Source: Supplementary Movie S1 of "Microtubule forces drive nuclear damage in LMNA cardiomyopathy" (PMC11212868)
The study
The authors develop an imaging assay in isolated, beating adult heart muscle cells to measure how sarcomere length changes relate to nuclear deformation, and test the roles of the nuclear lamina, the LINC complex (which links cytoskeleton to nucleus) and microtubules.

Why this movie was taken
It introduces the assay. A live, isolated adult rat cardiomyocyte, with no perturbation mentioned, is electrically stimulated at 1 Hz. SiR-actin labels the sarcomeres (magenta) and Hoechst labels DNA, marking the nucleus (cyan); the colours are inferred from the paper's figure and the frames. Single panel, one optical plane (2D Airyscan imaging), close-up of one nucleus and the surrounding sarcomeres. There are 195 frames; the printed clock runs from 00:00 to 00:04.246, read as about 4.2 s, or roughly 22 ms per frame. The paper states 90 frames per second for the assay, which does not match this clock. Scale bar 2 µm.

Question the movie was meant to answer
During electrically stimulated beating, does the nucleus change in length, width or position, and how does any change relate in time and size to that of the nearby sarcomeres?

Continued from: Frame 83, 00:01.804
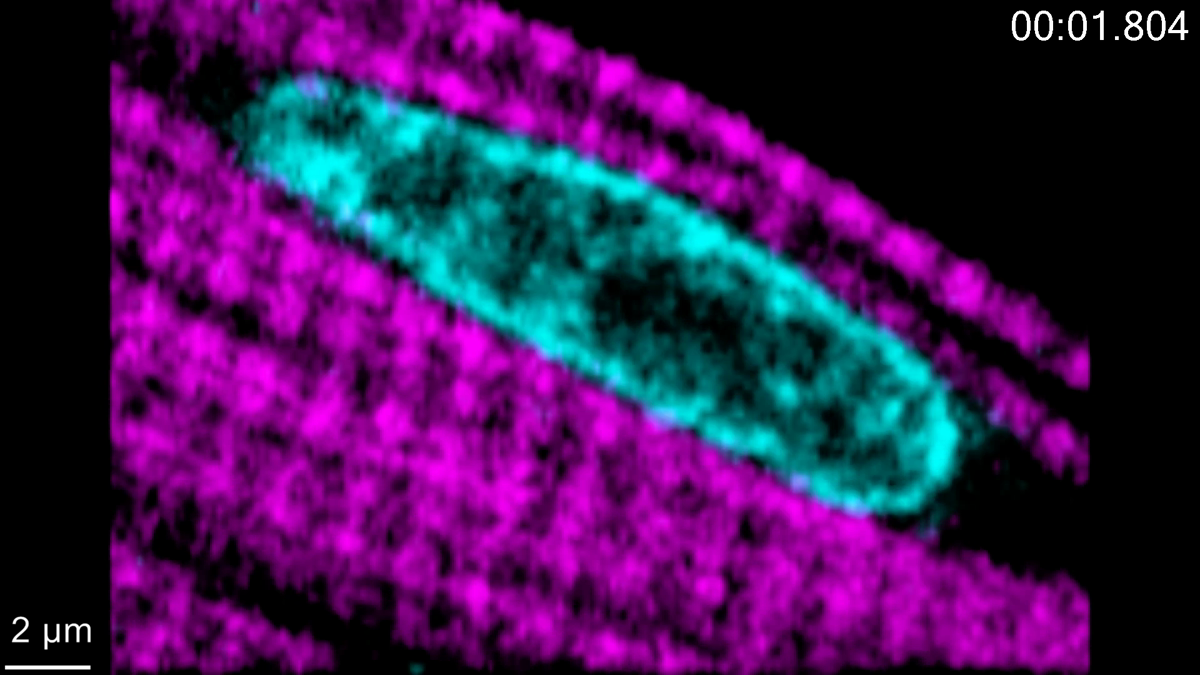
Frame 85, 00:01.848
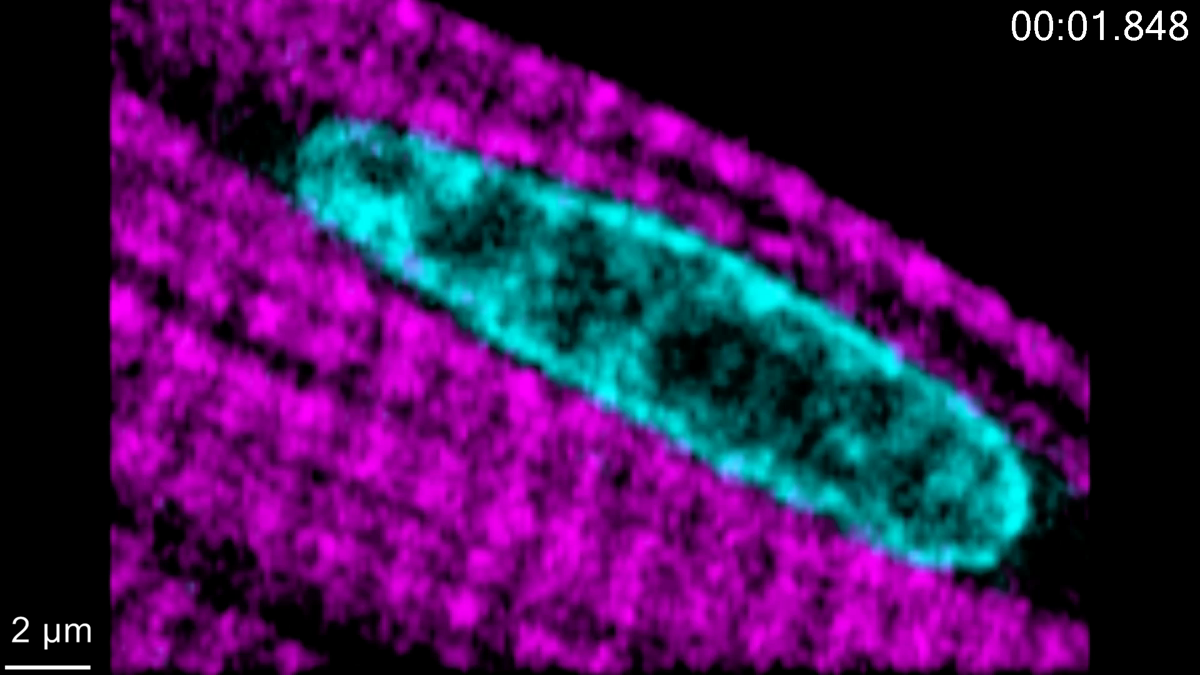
Relaxation continues quickly, and the nucleus nears its resting length while still well short of its resting place. It relengthens from about 18.5 to 19 µm and slims, while edge-myofibril beads spread from about 1.6 to 1.7 µm, so local nuclear and sarcomere strain recover together within one or two frames.

Most of the relengthening appears in the first 22 ms, when the trailing pole returns about 1.3 µm and the leading pole roughly 0.6 µm. Over the next 22 ms both poles move about 0.8 µm with no clear length change. Line scanning during such fast motion stretches the apparent length a little, so recovery of shape is probably somewhat more gradual than this. Even so, about 0.6 µm of displacement remains once length is nearly restored, as in the first beat, probably awaiting sarcomeres elsewhere.

The nucleus and the neighbouring cell edge also move roughly 0.5 µm back toward the cell interior, while deeper myofibrils move slightly less. The cell is therefore slimming as it lengthens, as expected at nearly constant volume, though some whole-cell swing may add to it.

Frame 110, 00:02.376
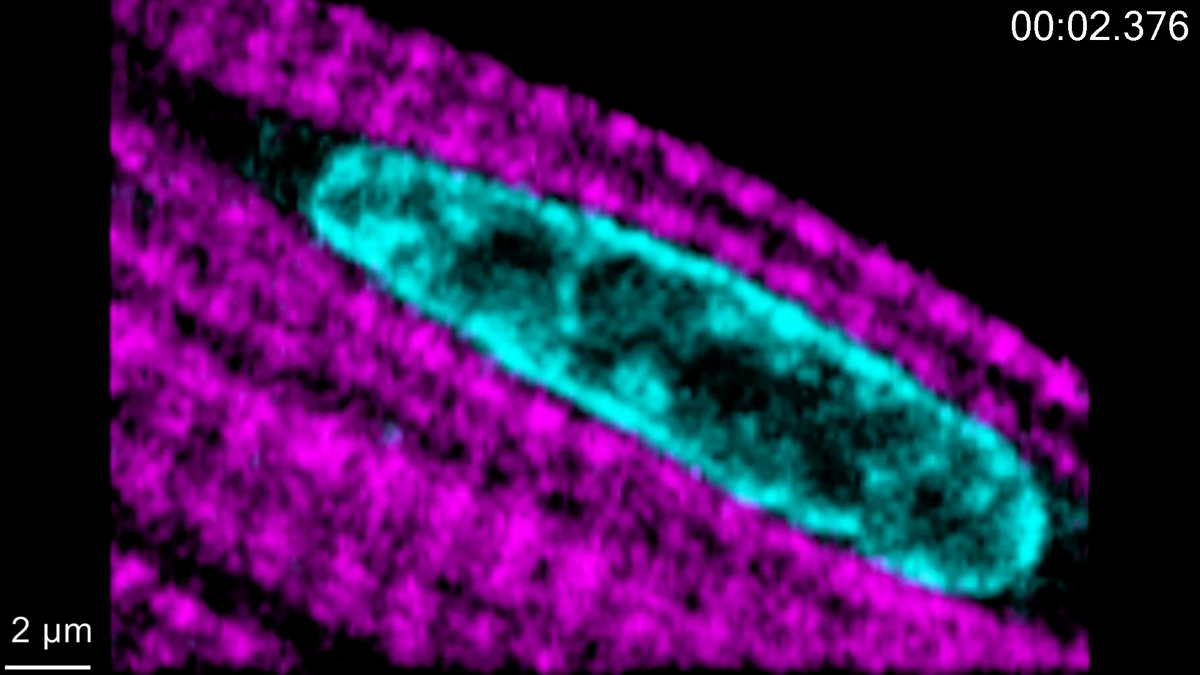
The cell finishes relaxing and settles into diastole, so the second beat ends as the first did, with a slow return of position after the nucleus has regained its length. The nucleus stays near 19 µm long while both poles move together by roughly 0.6 µm, most of it by 1.958 s and nearly all by about 2.09 s. The edge-myofibril beads keep a spacing near 1.7 µm, so this slow tail is again mainly transport, probably from residual relengthening elsewhere in the cell.

The chromatin pattern as a whole also changes, gradually from about 1.9 to 2.4 s while the nucleus comes to rest. A thin Hoechst-rich strand becomes distinct between two dim regions, other interior patches are replaced, and the outline becomes about 1% wider. Faint Hoechst-channel signal appears in the pocket ahead of the leading pole, where little was visible before, and the myofibril row beside the nucleus becomes clearer. Changes inside and outside the nucleus at once point to a slightly different optical section, from focus drift or a small vertical shift or roll of the cell, rather than to chromatin remodelling or swelling caused by the beat. The pocket signal could be mitochondrial DNA, since mitochondria crowd the poles of cardiomyocyte nuclei (PMC9527904), but it is not identified here.

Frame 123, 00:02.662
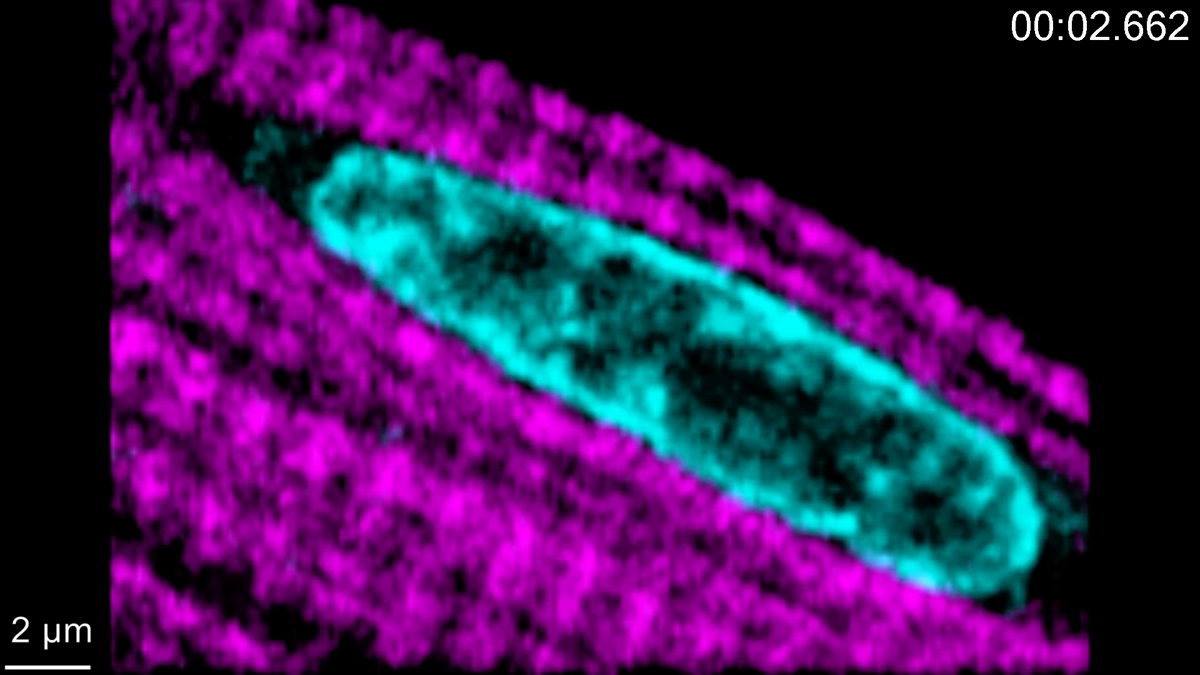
The cell rests in diastole again, and its nucleus holds the shape and place it regained after the second beat. Over these 290 ms the nucleus stays close to 19 µm long with no measurable change in width, and the edge-myofibril beads remain about 1.7 µm apart. The myofibrils deeper in the cell shift and flicker only within noise, so they show no local contraction. Nuclear length matches the first two diastoles to within about 0.5%, which argues against deformation accumulating from beat to beat; the shift in optical section makes a difference that small uninterpretable.

The trailing pole lies about 0.1 µm inward in the last frame, the direction it takes in contraction, while the leading pole shows no such movement. The previous onsets put the next one near 2.68 s, so this could be its first trace, but it is too small to call.

The Hoechst-rich strand, the rest of the new chromatin pattern and the faint signal ahead of the leading pole all persist through this rest. The section has settled, and the chromatin within it is stable while the cell bears no active load.

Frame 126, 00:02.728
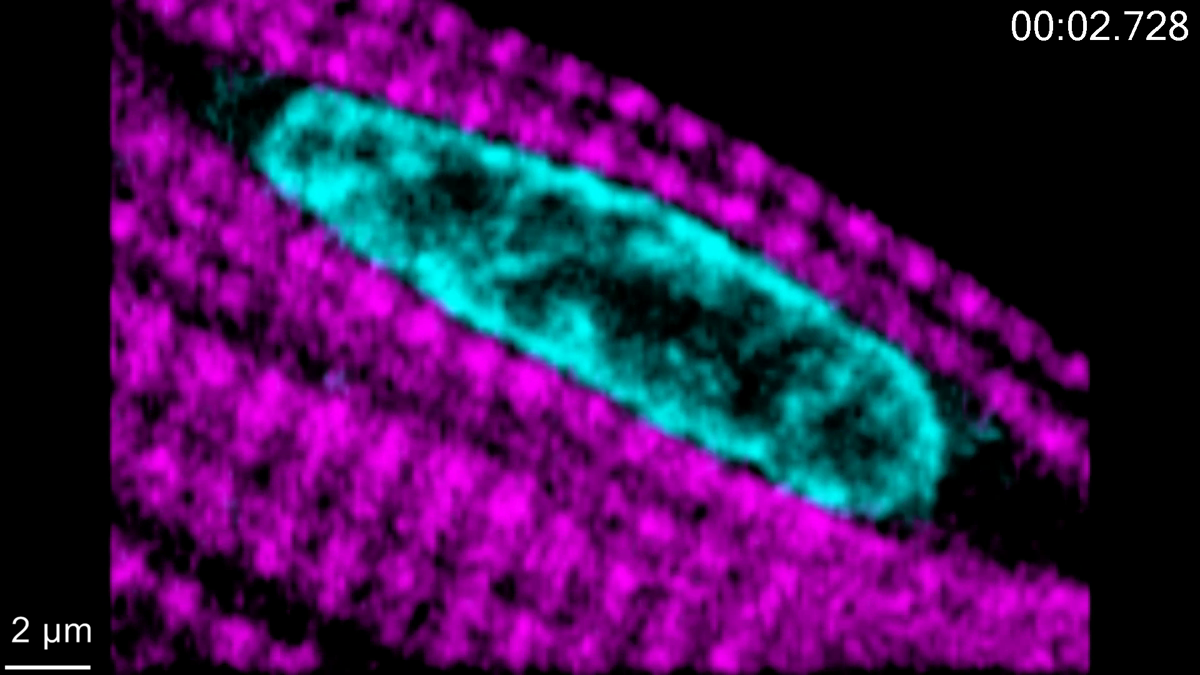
The third twitch arrives on time, and the nucleus is compressed and carried along as in the first two beats. It shortens from about 19.3 to 17.8 µm, roughly 7–8%, widens slightly and looks blunter at its trailing pole. Edge-myofibril beads close from about 1.7 to 1.6 µm, presumably because released calcium has again recruited crossbridges.

Most shortening appears in the first 22 ms, when the trailing pole moves roughly 1.2 µm and the leading pole only 0.3 µm; over the next 44 ms both poles move at more similar rates. As before, later recording of the trailing pole within each frame exaggerates this order. Three onsets about 0.99 s apart, with similar strain, strengthen the case for reproducible coupling; any lag is below this resolution.

The cell edge also shifts outward by roughly 0.7–0.8 µm and the deeper myofibrils by about 0.5 µm, with the nucleus between them. The sideways motion is thus tied to the beat and graded across the cell, which fits thickening as the cell shortens, possibly with some whole-cell swing. The new chromatin pattern moves with the nucleus.

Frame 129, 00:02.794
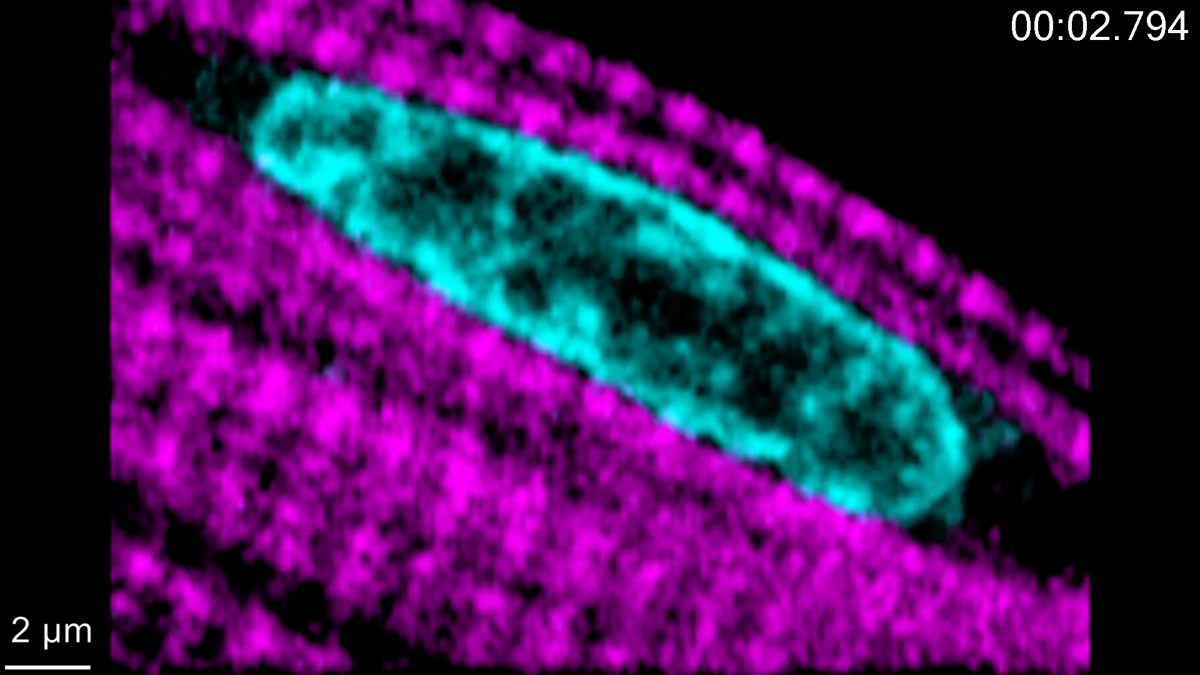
The third twitch peaks and the cell begins to relax, presumably because calcium removal now lets crossbridges detach faster than they form. Contraction carries both poles another 0.3–0.4 µm until 2.750 s, with nuclear length steady near 17.8 µm, so transport again slightly outlasts compression. The nucleus is nearly stationary around 2.77 s. Release then speeds up: in the last 22 ms the trailing pole moves back 0.8–0.9 µm and the leading pole only about 0.2 µm. The trailing pole returns faster because it has farther to go, and its later recording within each frame leaves open whether it starts first. The nucleus relengthens to about 18.7 µm as edge-myofibril beads spread from about 1.58 to 1.65 µm, with no resolvable lag. Nuclear width peaks about 3% above rest.

Reversal again falls 80–100 ms after onset, closely matching beat two. A small notch in the Hoechst rim, on the inner flank near the trailing pole, persists throughout this interval and is deeper than in the preceding rest, where a shallow dip already lay at the same place. It may be a fold in the envelope or a local gap in peripheral chromatin that compression accentuates.

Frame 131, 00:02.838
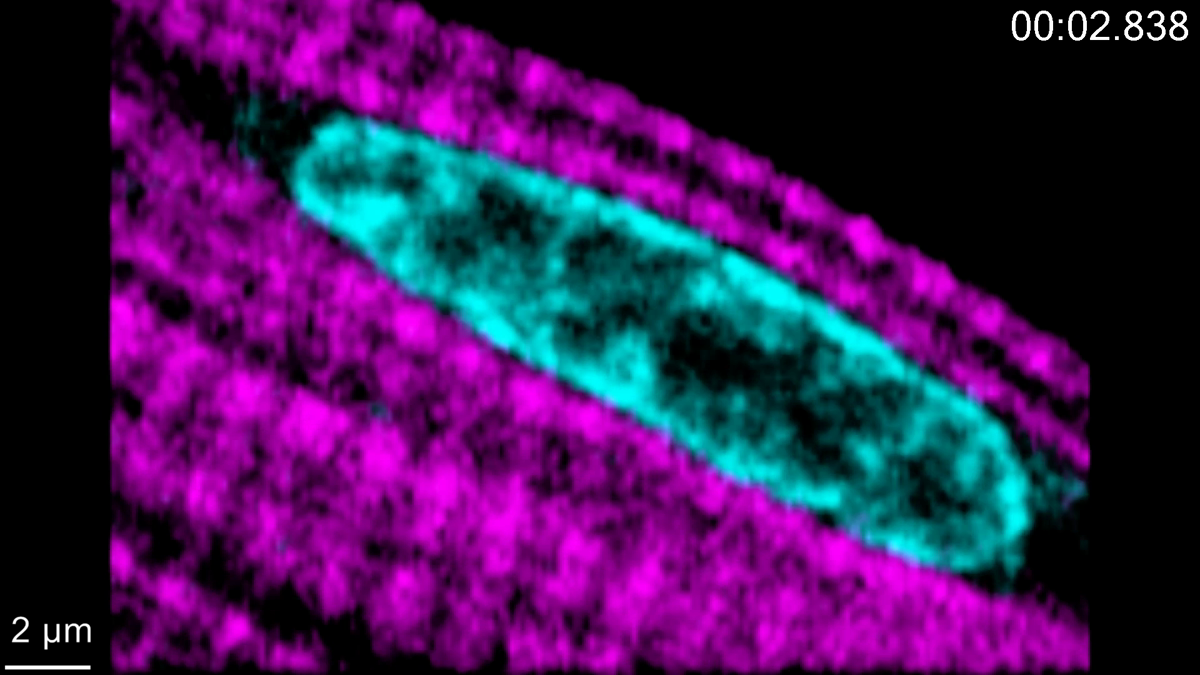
The cell relaxes at its fastest, and its nucleus nears resting length before it is back in place. In the first 22 ms the trailing pole returns about 1.2 µm and the leading pole roughly 0.7 µm, so the nucleus relengthens from about 18.7 to 19.3 µm and slims slightly. Over the next 22 ms both poles move about 0.6–0.7 µm together. Line scanning slightly stretches the nucleus during this fast return, so the true recovery is more gradual, but about 0.5 µm of displacement clearly remains when length is restored. Edge-myofibril beads spread from about 1.65 to 1.7 µm, so local strain is released with no resolvable lag, while transport continues, probably driven by sarcomeres still relengthening elsewhere.

This residual displacement has now followed all three beats, as expected of repeatable, largely elastic coupling. The cell edge returns inward by about half a micrometre and the deeper myofibrils by about 0.4 µm, so the cell slims as it lengthens.

The rim notch on the inner flank is still visible near resting length. That weakly argues against a fold formed only by compression, although the relaxed diastolic state is the better test.

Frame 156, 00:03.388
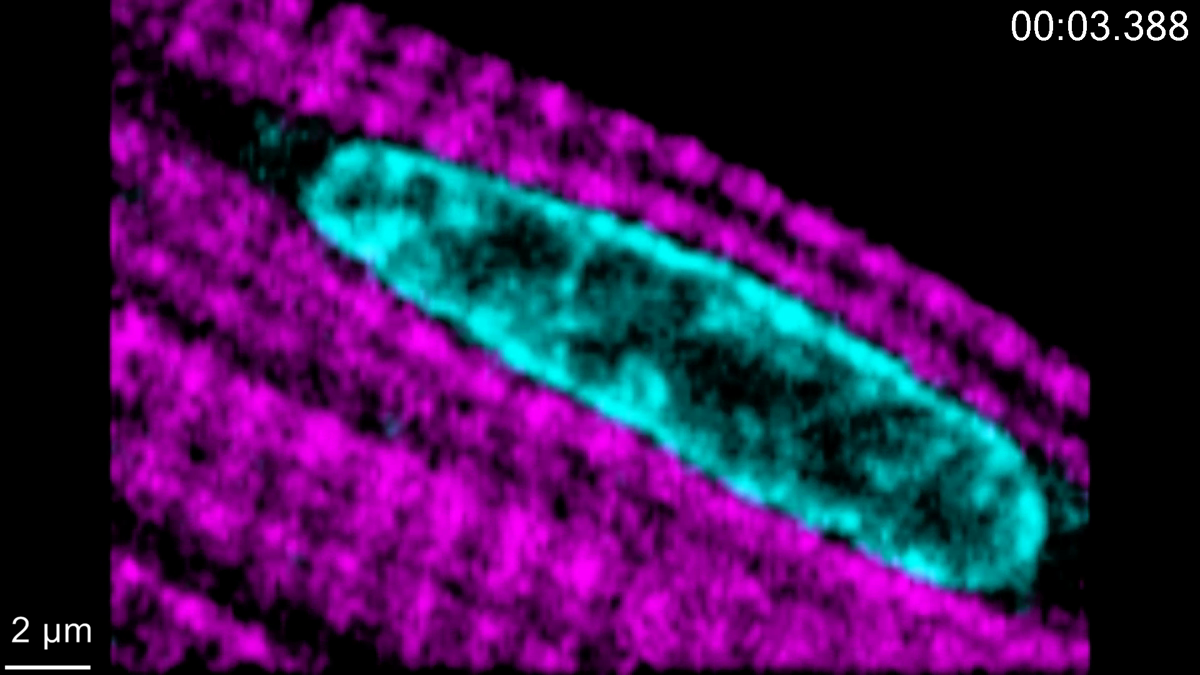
The cell completes the slow tail of its third relaxation and returns to diastole, presumably as the last crossbridges detach and elastic elements such as titin recoil. The nucleus, already back near 19 µm, is carried another 0.5–0.6 µm along the myofibrils, with both poles moving by similar amounts. Much of this is done by 2.926 s and nearly all by about 3.10 s, some 420 ms after the twitch began; it then stays still. Edge-myofibril beads stay roughly 1.7 µm apart, so this is again transport with little local strain. Nucleus and cell edge also settle about 0.3 µm inward as the cell finishes slimming.

The Hoechst-rich strand between two dim regions, and the chromatin pattern around it, are the same as in the previous diastole. A full cycle of compression and release has therefore left the visible chromatin arrangement unchanged, and the optical section is stable across the beat. The rim at the notch is shallower than in contraction but still slightly uneven at rest, which tentatively favours a local chromatin gap that compression accentuates over a fold made anew each beat.

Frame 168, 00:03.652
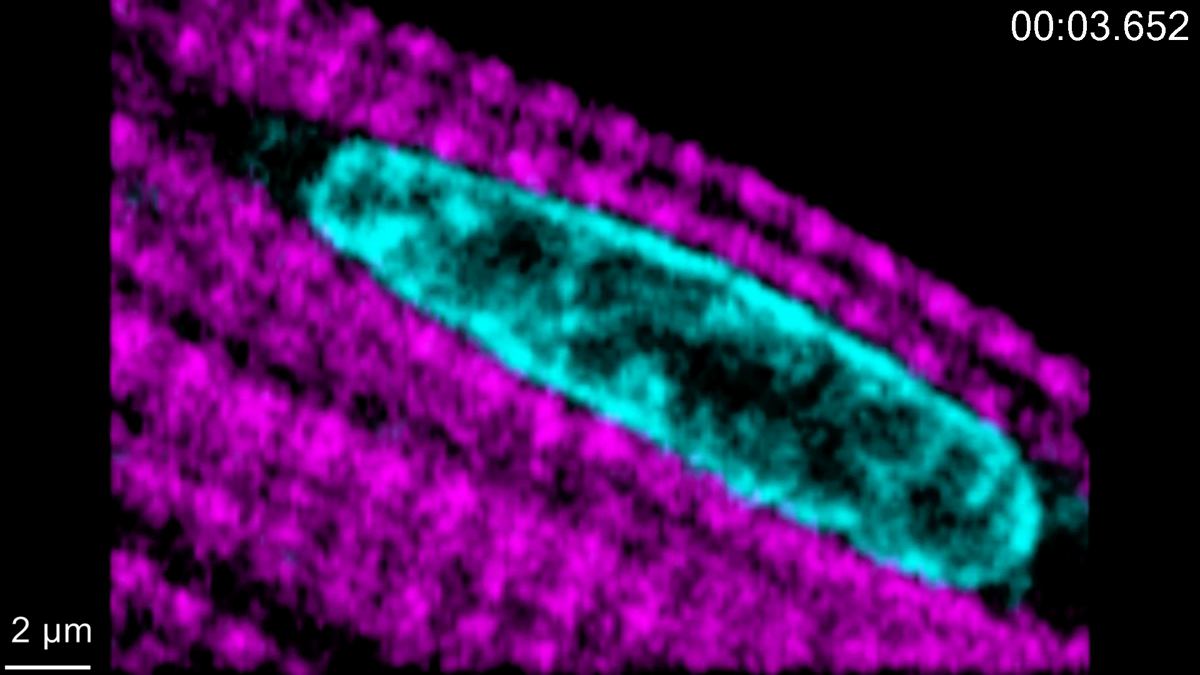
The cell spends this diastole at rest, with a faint sign at the very end that the fourth twitch may be starting. Until about 3.63 s the nucleus stays close to 19 µm long with no measurable change in width, and the edge-myofibril beads keep their positions and spacing near 1.7 µm. A third full recovery to the same length is further evidence against deformation building up from beat to beat.

Only in the last frame does the trailing pole move inward, by about 0.1–0.2 µm, while the leading pole stays put. A similar small shift appeared one period earlier, just before the third twitch, and earlier onsets predict the next at about 3.66 s. This makes it more likely to be the first trace of contraction, caught at the trailing pole because that end is recorded last within the frame; bead spacing cannot yet confirm sarcomere shortening.

The Hoechst-rich strand stays visible throughout, so the chromatin pattern holds steady while the cell rests.

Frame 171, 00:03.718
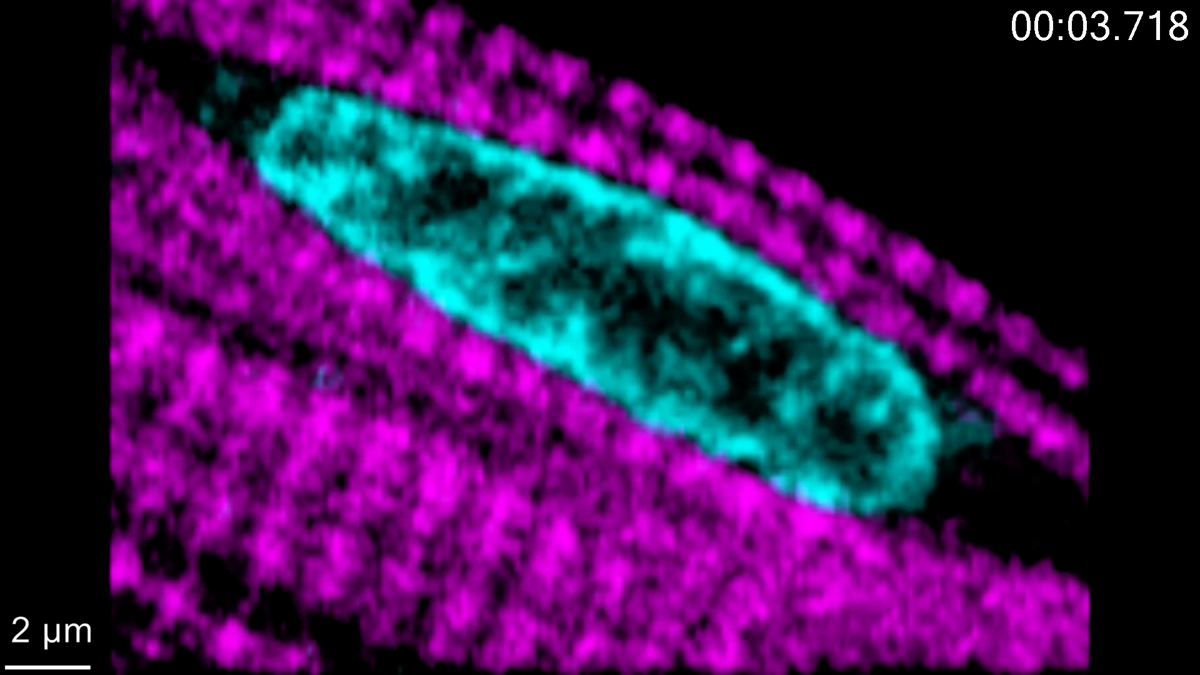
The fourth twitch is under way, and the nucleus is compressed and carried as in the earlier beats. It shortens from about 19.2 to 17.7 µm, roughly 7–8%, widens by about 2%, and its trailing pole looks blunter, while edge-myofibril beads close from about 1.7 to 1.55 µm, presumably as released calcium again recruits crossbridges.

In the first 22 ms the trailing pole moves about 1.3 µm and the leading pole only 0.4 µm or so. The poles then move at increasingly similar rates and slow together; the early contrast is partly the later recording of the trailing pole. This makes the small trailing-pole shift just before more likely the true first trace of contraction. Four closely matching responses about 0.99 s apart support reproducible coupling, without identifying the linkage or resolving a lag.

Nucleus and cell edge again move outward by roughly half a micrometre as the cell thickens. The inner-flank rim notch deepens within 22 ms of onset, as it did in the third contraction, so compression probably accentuates a pre-existing gap or fold, although a small focus change could too.

